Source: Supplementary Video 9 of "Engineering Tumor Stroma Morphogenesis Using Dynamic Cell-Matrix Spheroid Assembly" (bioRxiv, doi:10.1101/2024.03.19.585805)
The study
The authors culture colorectal cancer cell lines (mouse MC38 and CT26, human HT-29) in ultra-low attachment round-bottom 96-well plates, with or without small amounts of extracellular matrix (decellularized pig small intestine, Type I Collagen or Matrigel) in the medium, and compare how the cultures develop.

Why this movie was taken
It is the HT-29 condition without added matrix, the control for the HT-29 movies with matrix. A suspension of single cells (about 2,500 per well) was plated in 100 µl of medium. The frames are a single greyscale panel that looks like transmitted light; no fluorescent marker is mentioned. Imaging used a 10x objective at 37°C and 5% CO2, began within 5 minutes of plating and took one image every 15 minutes, pausing for feeding. The file name says day 0 to 3, but 192 frames at 15 minutes would cover only 48 h, so the exact time span is unsure. No clock or scale bar is visible in the frames shown.

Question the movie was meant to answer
How do the position and arrangement of HT-29 cells in the well change over the first days without added matrix, and when?

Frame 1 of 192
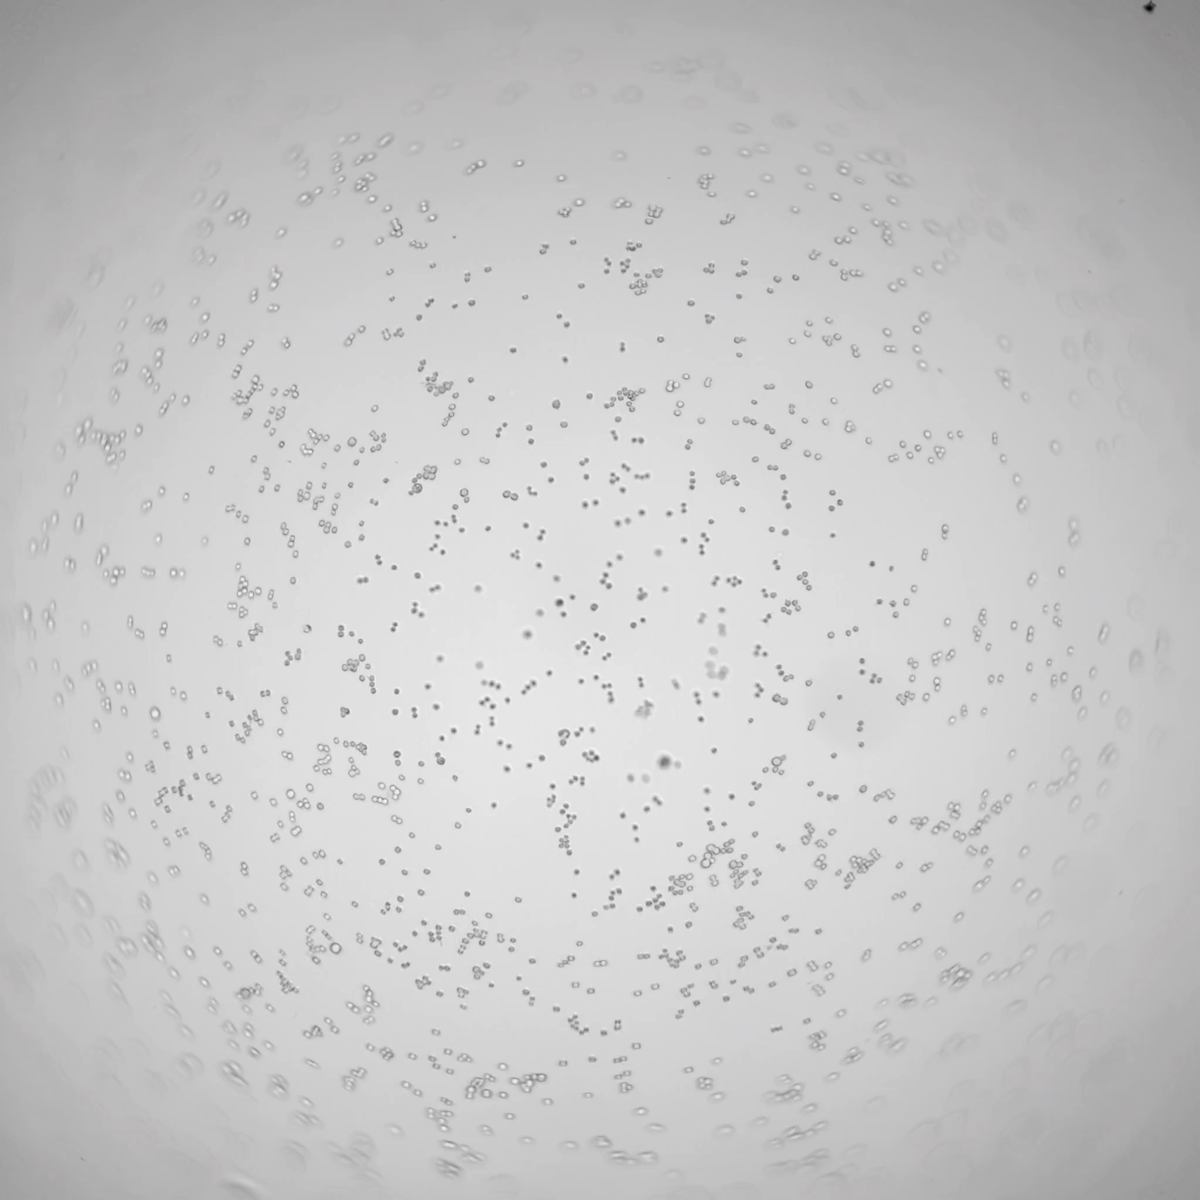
HT-29 cells are human colorectal cancer epithelial cells that, in ordinary culture, adhere to their substrate through integrins and to each other through E-cadherin junctions. Here the ultra-low attachment surface denies them a substrate and no matrix has been added to bridge them, so gravity, the curved well bottom and cell-cell adhesion are the main things that could bring them together. In many epithelial cancer lines, cells in such wells roll or drift down the slope, collide, and strengthen cadherin contacts as actomyosin tension draws the aggregate tighter. This control asks how far and how fast HT-29 cells gather without matrix.

Minutes after plating, the population is still dispersed: rounded, unspread cells lie over most of the visible bowl as singles, pairs and small loose groups, with no dominant central aggregate. The pairs and groups may be remnants of incomplete dissociation, chance contacts during settling or, for some pairs, recent divisions; one frame cannot separate these. Only about a thousand of the roughly 2,500 plated cells can be picked out, so many are probably still sinking above the focal plane or resting on slopes beyond the field. The paler, stretched look of cells toward the rim reflects focus and optics on the curved wall, so it is not evidence of spreading or a different cell state.

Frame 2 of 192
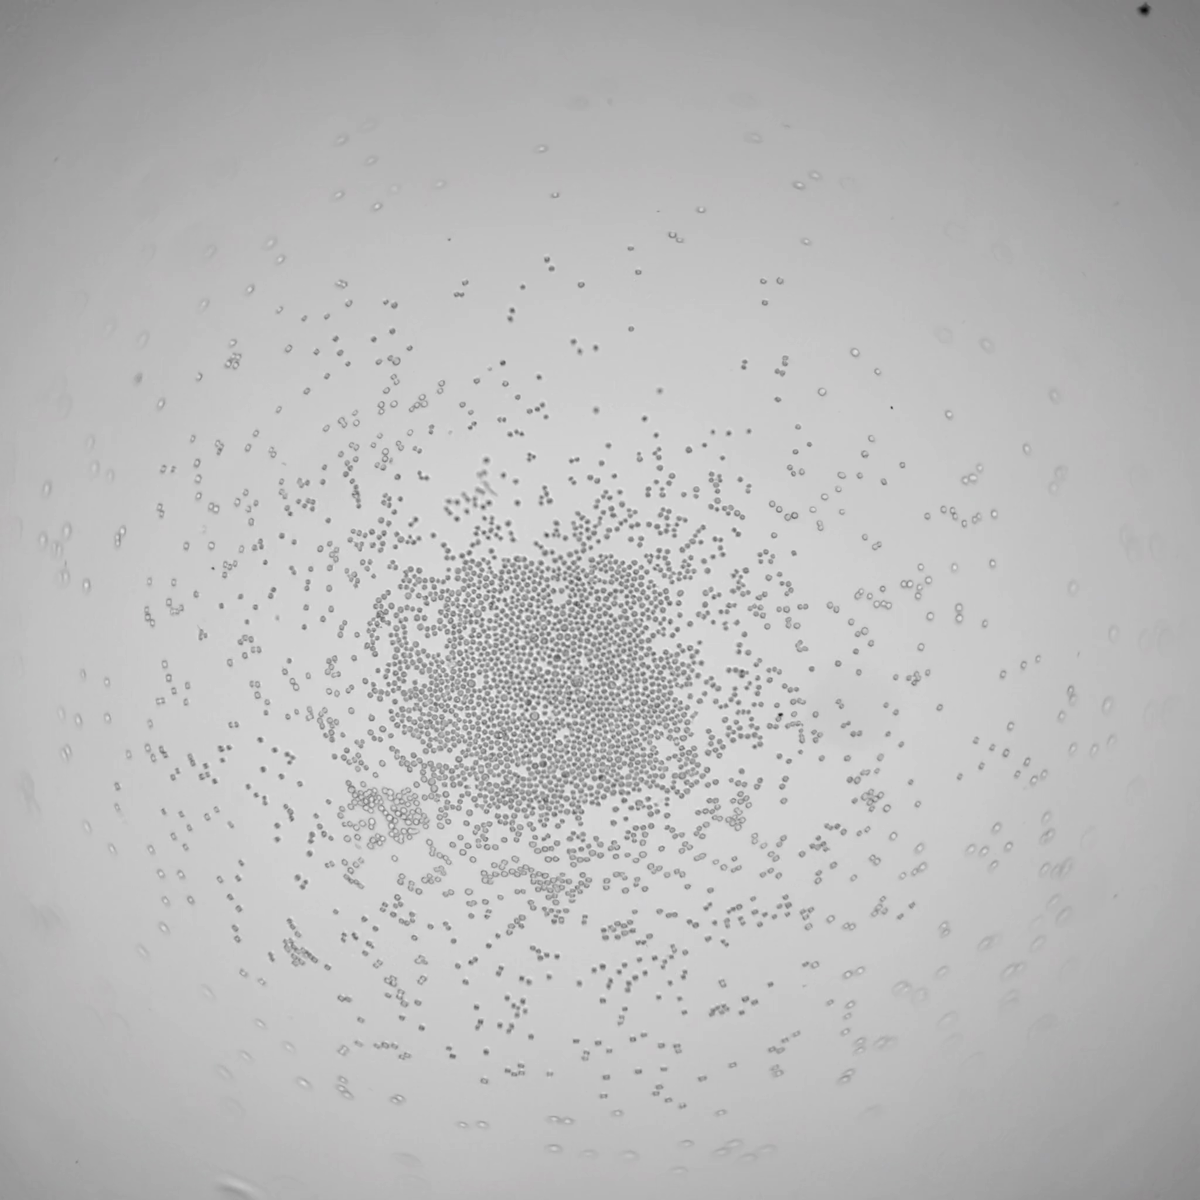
Gravity has gathered the HT-29 cells into a broad, nearly single-layered sheet at the bottom of the bowl, within one nominal 15-minute interval. That is too fast for crawling, and the cells have no adhesive substrate to crawl on, so sinking and rolling down the low-friction wall are the likely transport, perhaps helped by convection in the medium. The upper slopes have thinned, while scattered cells and a few loose groups still surround the sheet, some probably on their way in.

Many more cells are now visible than before, far more than division could supply. The newcomers must have come from medium above the focal plane or from slopes outside the field; the frames cannot say which source mattered more.

The cells remain round and separately outlined, with small gaps between them, so this is crowding rather than compaction. Neighbours now touch, which would let E-cadherin contacts begin to form, but the frames cannot show whether they have.

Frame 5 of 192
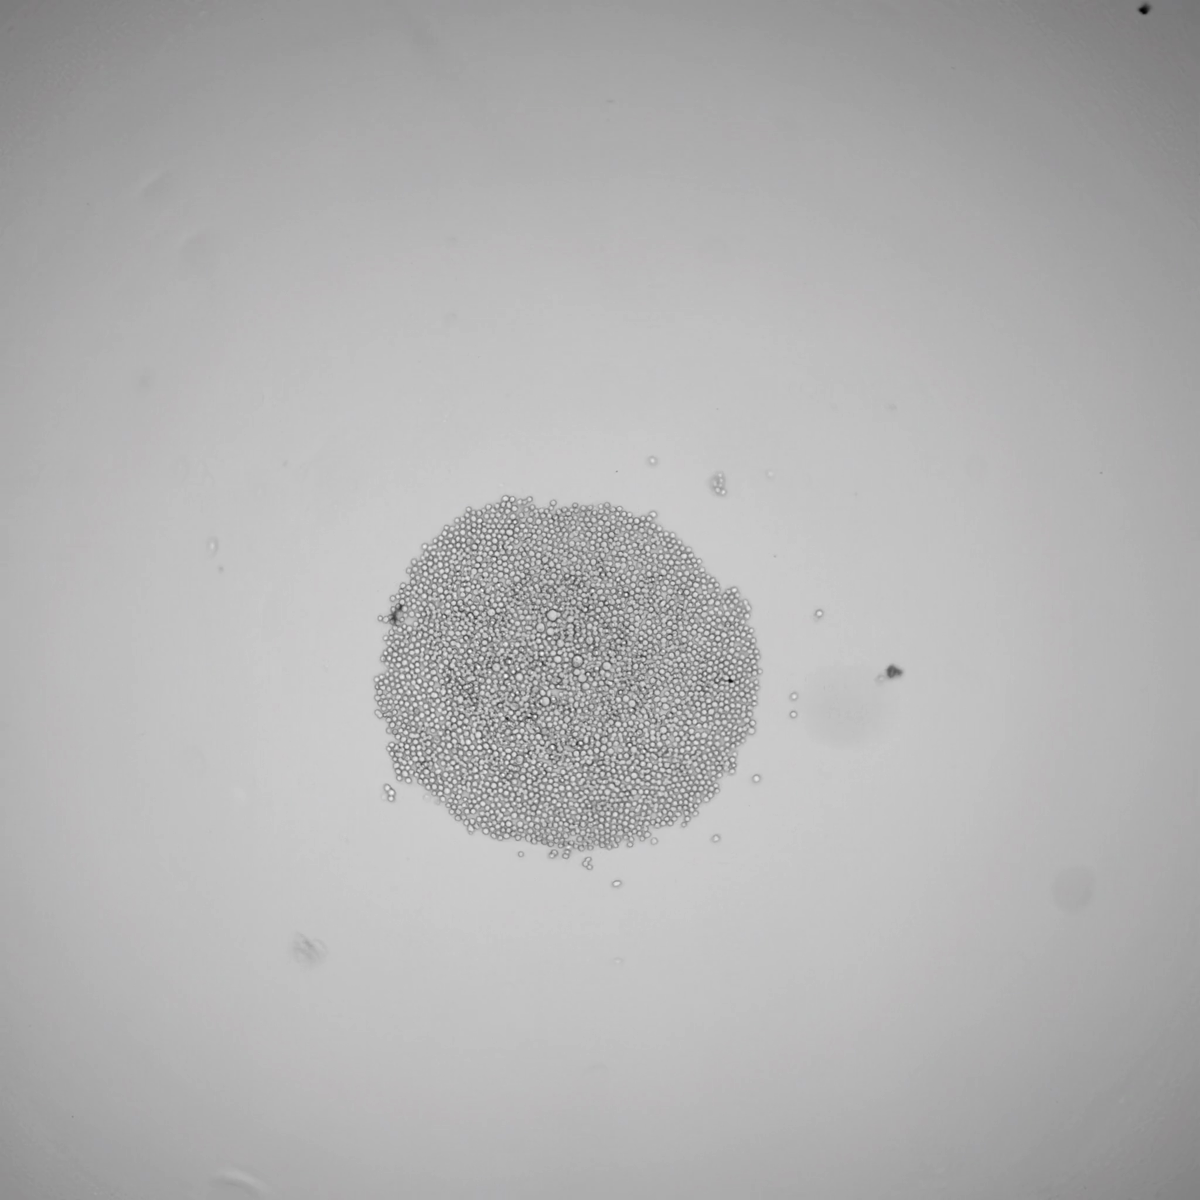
The HT-29 cells have nearly finished gathering: almost the whole population now lies in one crowded, roughly circular disc at the bottom of the well. Most arrived within the first nominal 15 minutes of this interval; fewer stragglers joined in the next, and almost none in the last. This fast-then-slow course fits passive rolling that ends as the slopes empty, supporting the earlier reading that gravity, not crawling, drives collection.

The open gaps in the sheet have closed, yet the disc's width has hardly changed since it formed, so the cells show no clear contraction as a group. Toward the centre, outlines increasingly overlap and darken, probably because cells pushed inward by their neighbours are stacking into a second layer, though early tightening of contacts could contribute. Edge cells remain round and individually distinct. E-cadherin adhesion may be starting, but packing alone would explain this arrangement. The few conspicuously large cells near the centre could be mitotic, polyploid or swollen.

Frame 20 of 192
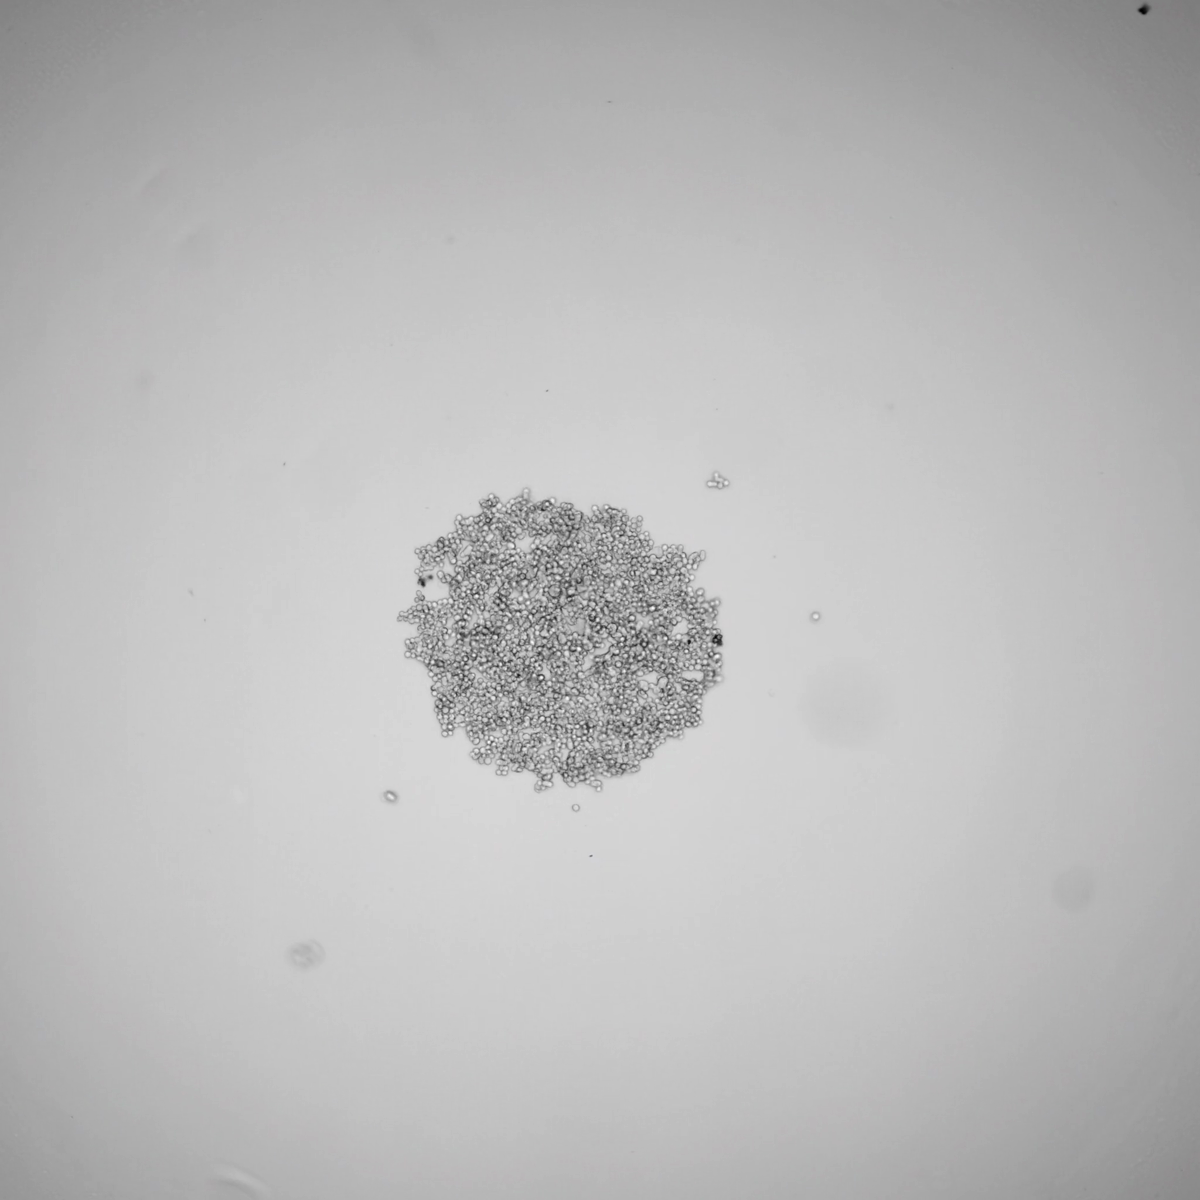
The HT-29 cells are now behaving as a cohesive sheet, pulling together over a nominal 3.75 hours rather than just settling. The disc loses nearly a fifth of its width, about a third of its area, in a steady retraction much slower than the initial gathering. As it shrinks, its smooth rim breaks into knobbly clusters, then holes open inside it, one first and several by now, while cells between them crowd into darker, overlapping clumps and strands.

Gravity-driven packing should close gaps, so cells have probably formed adhesive contacts, likely E-cadherin-based, and actomyosin tension is drawing neighbours together locally faster than the sheet can close in as a whole. In mammary cell lines, projected area also shrinks fast in an early aggregation phase that needs E-cadherin and actin [PMC6361217]. Some cells piling onto others would also reduce the area. Packing alone, offered earlier as sufficient, no longer explains the arrangement.

A dark particle, probably debris, reaches the rim early on and stays there as the rim moves in. Outside the disc, a small group rearranges in place and a pair stays put while the sheet's edge recedes from it, suggesting that contact, not long-range attraction, drives the gathering. Most cells remain individually outlined, so compaction is still early.

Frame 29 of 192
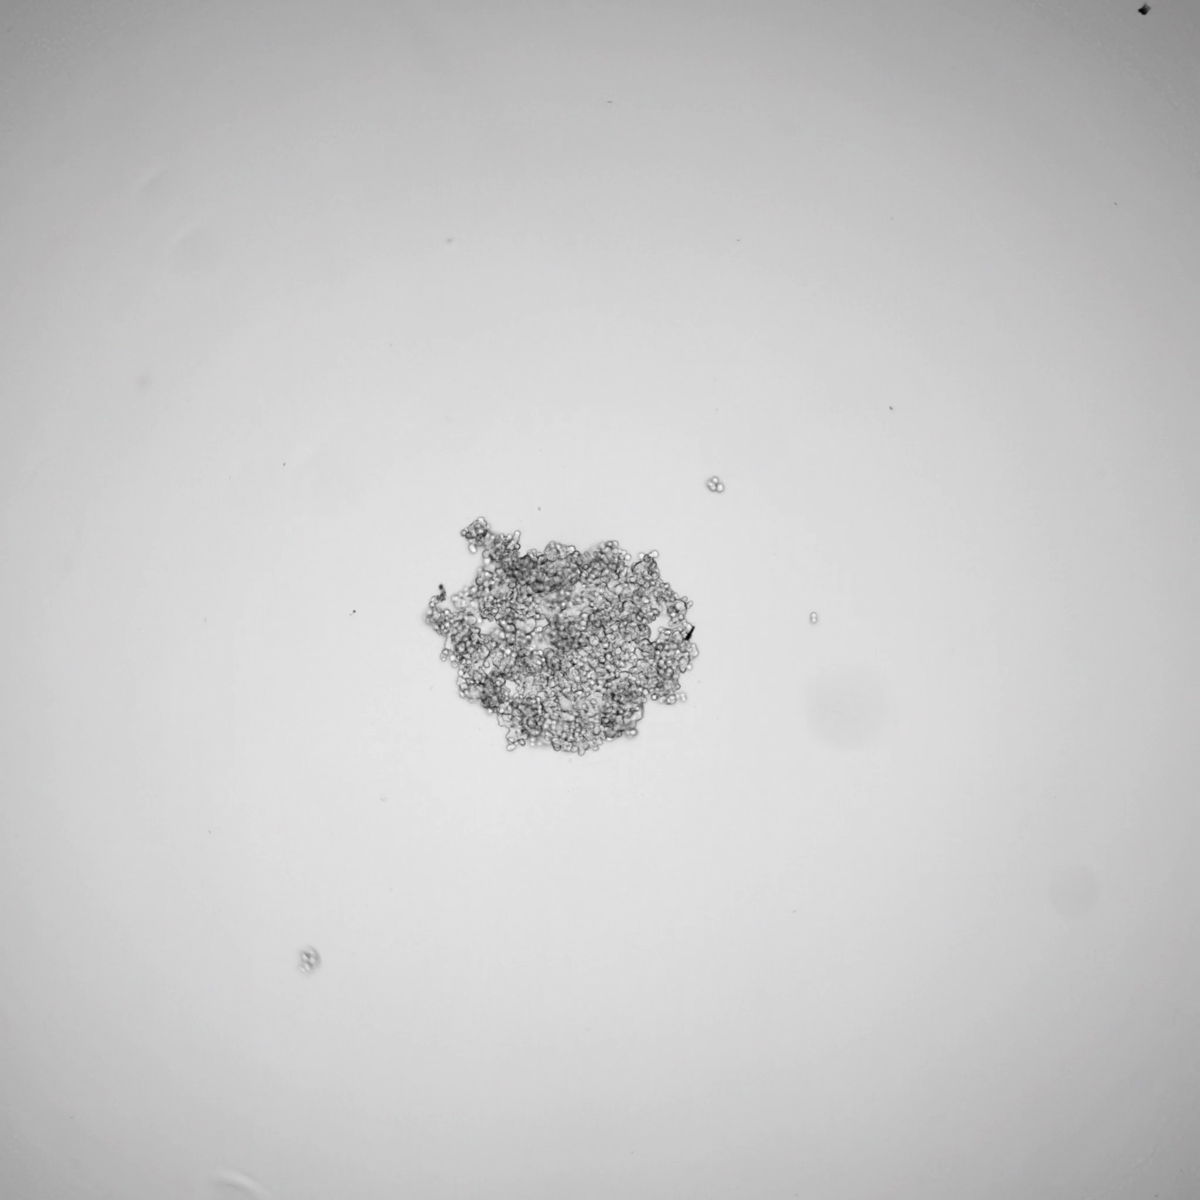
The HT-29 sheet is contracting faster and under enough tension to tear: over a nominal 2.25 hours it loses nearly two-fifths of its projected area. Within the first 15 minutes the rim beside an existing hole gives way, and a strand of cells peels free, swings outward, then folds back and shortens to a stub. The strand stays linked throughout, good evidence that its cells adhere, probably through cadherins, though fluid motion may have helped swing it.

Near the strand's base, cells pile into a dense, dark band while a thin, gappy zone opens behind it. Actomyosin tension is probably pulling cells into local clumps, so the sheet thickens unevenly, by folding or stacking, rather than rounding up smoothly.

Away from the sheet, the small loose group rounds into a tight cluster, showing that compaction needs only contacting neighbours. The pair that had sat just off the rim leaves its place within one step, about an hour in, and has probably rolled into the sheet. One isolated cell becomes a pair within the first step; it may have divided, or two stacked cells may have tipped apart. Many edge cells remain round, so compaction is still incomplete.

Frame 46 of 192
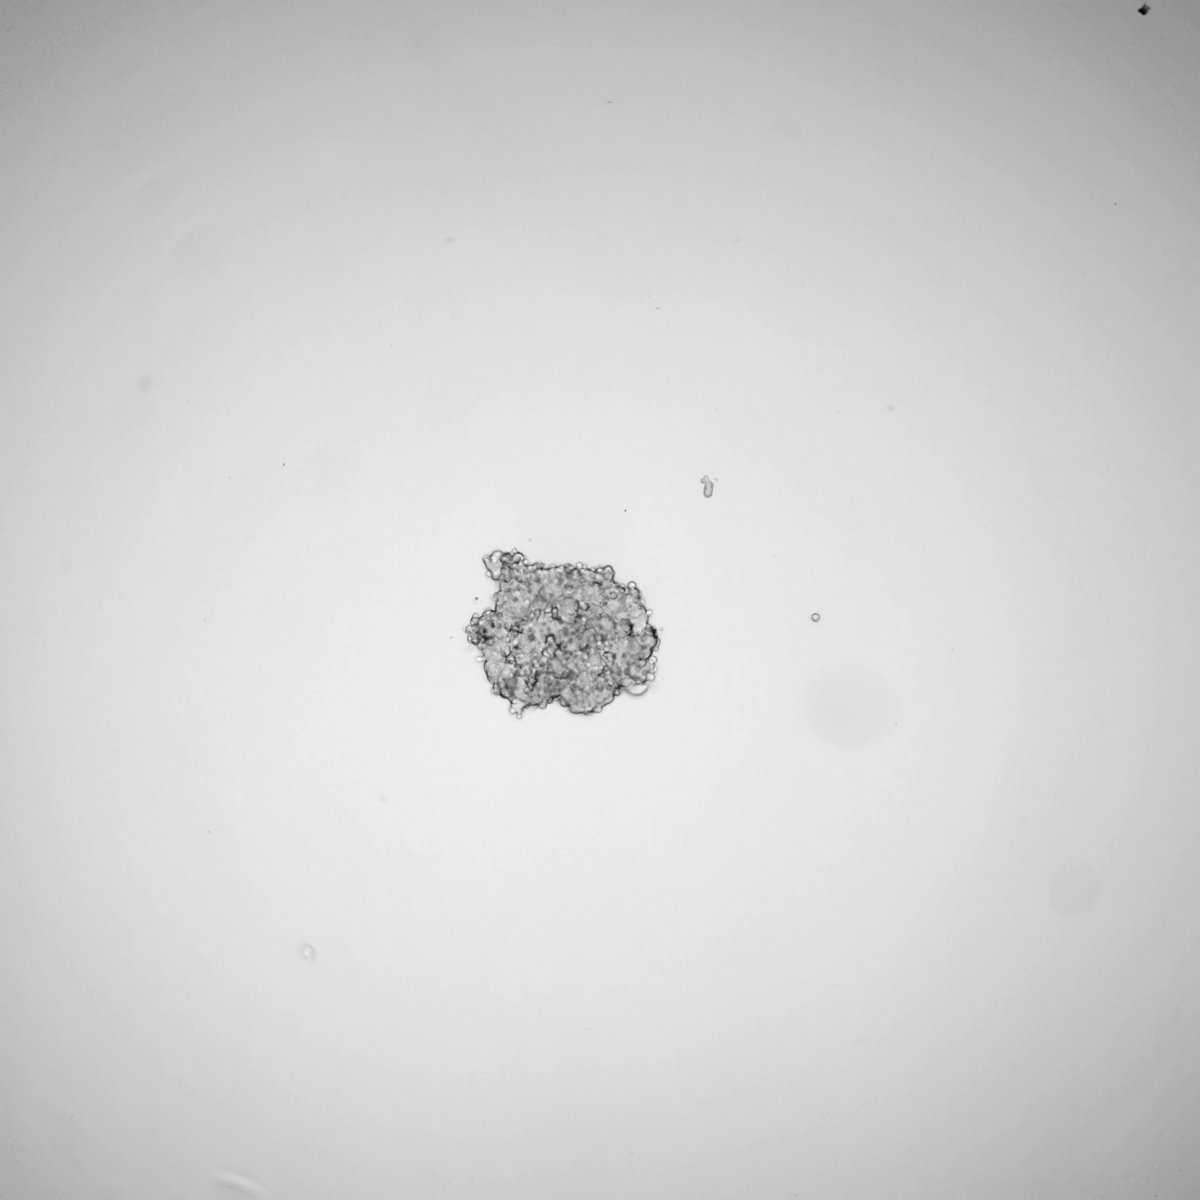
The HT-29 sheet is becoming a compact aggregate: over a nominal 4.25 hours its projected area falls by about 44 percent, quickly at first and then more slowly. Gaps still open and shift for a while, and the last clear hole closes only after about 2.5 hours, so contraction of the whole mass gradually overtakes the local clumping that opened them. Later, most round outlines merge and stretches of the rim become smooth and continuous.

Cells are probably flattening against one another as E-cadherin contacts spread and cortical actomyosin pulls them tighter. Loss of fluid-filled gaps would make boundaries scatter less light, explaining why they fade without the mass darkening; some stacking is also likely. The slowing suggests growing resistance as cells pack. The torn-edge clump remains a protruding knob, so rounding is incomplete.

The nearby satellite cluster opens into a short chain, then draws together again with fainter internal outlines, so its contacts hold while its shape stays loose. A second group farther out loses most of its bulk within one step, so cells can still leave the slope. The isolated pair becomes one round body about 1.25 hours in, which weakens the division reading; overlap, re-merging or loss of one cell are all possible.

